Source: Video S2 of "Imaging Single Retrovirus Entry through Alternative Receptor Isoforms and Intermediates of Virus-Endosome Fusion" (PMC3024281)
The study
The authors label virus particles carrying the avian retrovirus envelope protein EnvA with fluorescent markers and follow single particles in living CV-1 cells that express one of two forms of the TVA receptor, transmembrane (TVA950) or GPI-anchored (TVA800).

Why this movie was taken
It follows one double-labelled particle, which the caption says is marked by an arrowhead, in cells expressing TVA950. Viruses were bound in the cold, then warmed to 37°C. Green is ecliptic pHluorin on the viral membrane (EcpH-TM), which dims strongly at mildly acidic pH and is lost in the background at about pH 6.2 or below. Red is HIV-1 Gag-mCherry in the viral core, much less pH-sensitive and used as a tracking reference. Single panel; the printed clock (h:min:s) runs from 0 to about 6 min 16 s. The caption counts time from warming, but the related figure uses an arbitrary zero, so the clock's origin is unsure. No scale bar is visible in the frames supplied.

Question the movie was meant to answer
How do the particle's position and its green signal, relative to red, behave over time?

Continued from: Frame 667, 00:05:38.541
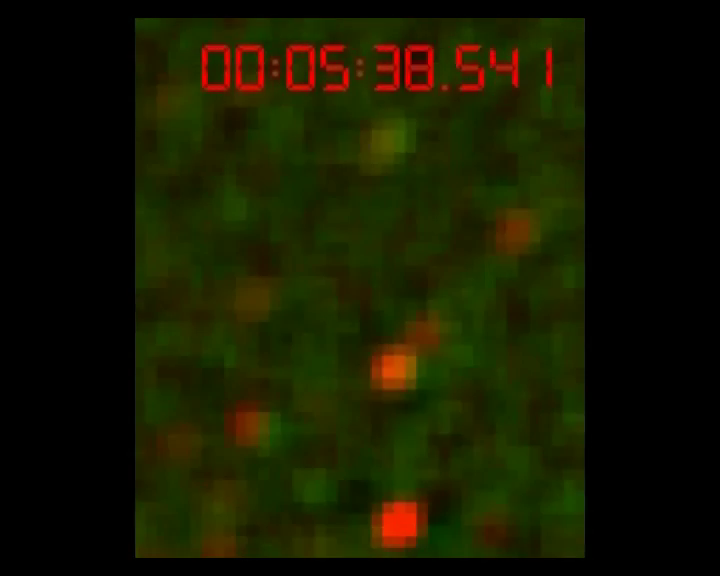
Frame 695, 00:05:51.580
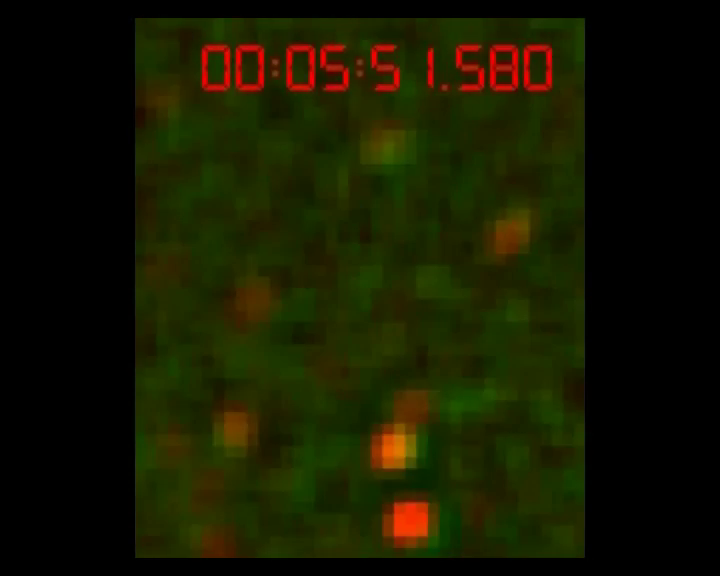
The long-anchored mixed-label virus is now being transported, so the shift I noted last time was probably the start of a run rather than a brief tug. It moves steadily toward the brightest mCherry particle from 339 s, makes its largest step between about 345.5 and 346.5 s, then stalls and slips back slightly. The dim mCherry-rich particle that had passed it reverses and catches up by 344 s, is left behind by 347 s, then edges closer again. Following the same path fits two carriers using a shared microtubule, though their overlap makes identities less certain. They separate, so there is no sign of stable carrier fusion. The mixed-label virus keeps its EcpH throughout, so its run brings no clear acidification.

The tracked virus, followed by continuity, only jitters until a small step away from these particles by 352 s. Its EcpH remains little above background, about a ninth of its recovered level, while its mCherry is unchanged, consistent with continued mild acidity or an envelope depleted of EcpH.

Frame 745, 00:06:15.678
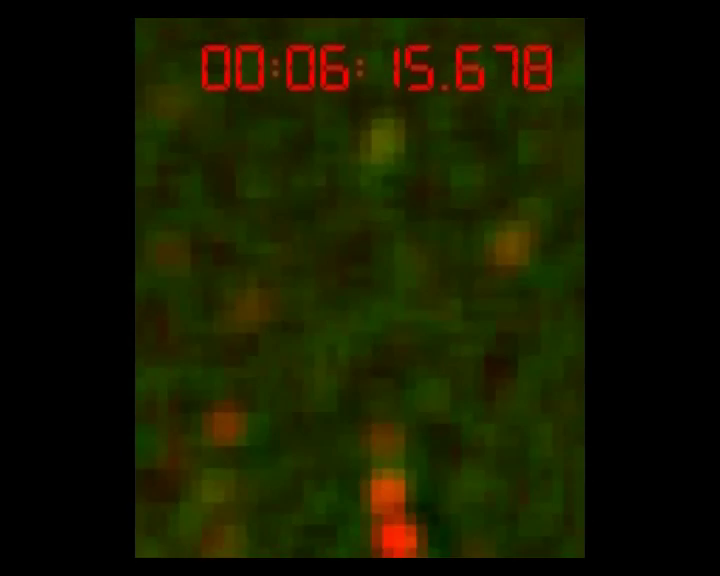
The mixed-label virus continues its intermittent, probably motor-driven transport toward the brightest mCherry particle. It steps closer by 356 s, pauses until about 365 s, advances by 369 s and steps again by 376 s. The brightest particle itself moves outward between 361 and 369 s, then stalls; other particles only jitter, so the field is not drifting as a whole. The dim mCherry-rich follower cannot be resolved from 356 to 373 s, probably because it overlaps the mixed-label virus or is out of focus. A similar particle reappears behind it by 376 s; if it is the same one, their contact was not stable carrier fusion. The mixed-label virus looks less EcpH-rich at the end, but one frame cannot establish acidification.

The tracked virus, followed by continuity, stays confined and is now nearly dark in EcpH, with less than a tenth of its recovered signal in the last ten seconds, while its core marker is as bright as before. The movie thus ends with two EcpH losses, a fast one around a rapid run and a slow one over about five minutes in one place, separated by one abrupt recovery. Fusion is not demonstrated, and this core marker may not be able to report it.

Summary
EnvA-bearing particles bind TVA950 and enter CV-1 cells. From other work, receptor-primed EnvA fuses in acidic endosomes. Envelope EcpH reports the surrounding pH, and Gag-mCherry keeps the core trackable.

The marked virus was EcpH-bright at first. It began moving after about 6 s and lost about half its EcpH by 9 s. It then ran quickly from about 12 to 16 s, most likely in an endosome, and lost the rest of its EcpH by 17 s, just after stopping. It stayed dark until 59 s. Between 60 and 66 s its EcpH returned to about the starting strength, most likely because it was recycled to the cell surface. It then stayed confined while EcpH faded slowly, to about half by 180–197 s, a third by 229–245 s and less than a tenth at the end. Its mCherry hardly changed throughout.

Other particles moved in independent stop-and-go steps, probably motor-driven. One virus left its partner at 147–152 s, lost its EcpH by 161 s while parked, and ran on in acid. A long-anchored one began a run near 339 s and kept its EcpH. Fusion was not demonstrated.

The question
Largely answered. Position and EcpH changed together early: half of the EcpH went at 8–9 s, after a small displacement, and the remainder at 16–17 s, as the run ended, while mCherry persisted. This supports entry into acid, probably at or below pH 6.2. EcpH then returned within a few seconds at 60–66 s, almost in place, and declined again with a time constant of about 150 s without a long run. The arrowhead disappears after 26 s, but the mCherry spot is continuous through the recovery and both labels regain their earlier brightness, so a different particle is unlikely. Other EcpH-positive particles lost little signal, so bleaching does not explain the second loss. The clock's uncertain origin prevents timing acidification from warming.

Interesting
1. The virus appears to go into acid, come back and fade again. With a similar outward-facing sensor, HIV-1 particles also dimmed and recovered quickly, which was read as recycling to the surface, before a final loss (PMC4749635). Recycling is likely here but not shown; an endosome losing its acidity remains possible. Brief acid washes of the medium would reveal a surface virus, and a releasable content marker would test fusion, because uncleaved fluorescent Gag in closely related work could not.

2. Acidification and transport may be only loosely linked. The marked virus lost half its EcpH before its run and the rest at its end, the breakaway virus lost most of its EcpH while parked between two runs, the slow second loss came without a run, and the anchored virus kept EcpH while running. Confidence is moderate. Nocodazole, and separately bafilomycin, with Rab5 or Rab7 labelling, could separate the two processes. The slow second loss could also be EcpH leaving the envelope; restoring neutral pH with ammonium chloride would tell.

3. Some particles were mCherry-rich from the first frame. They may already have been in acid, or may carry little EcpH. Confidence in either is low. Neutralising endosomes with ammonium chloride should restore EcpH only in acidified particles; imaging viruses on glass at neutral pH would measure their labelling variation.

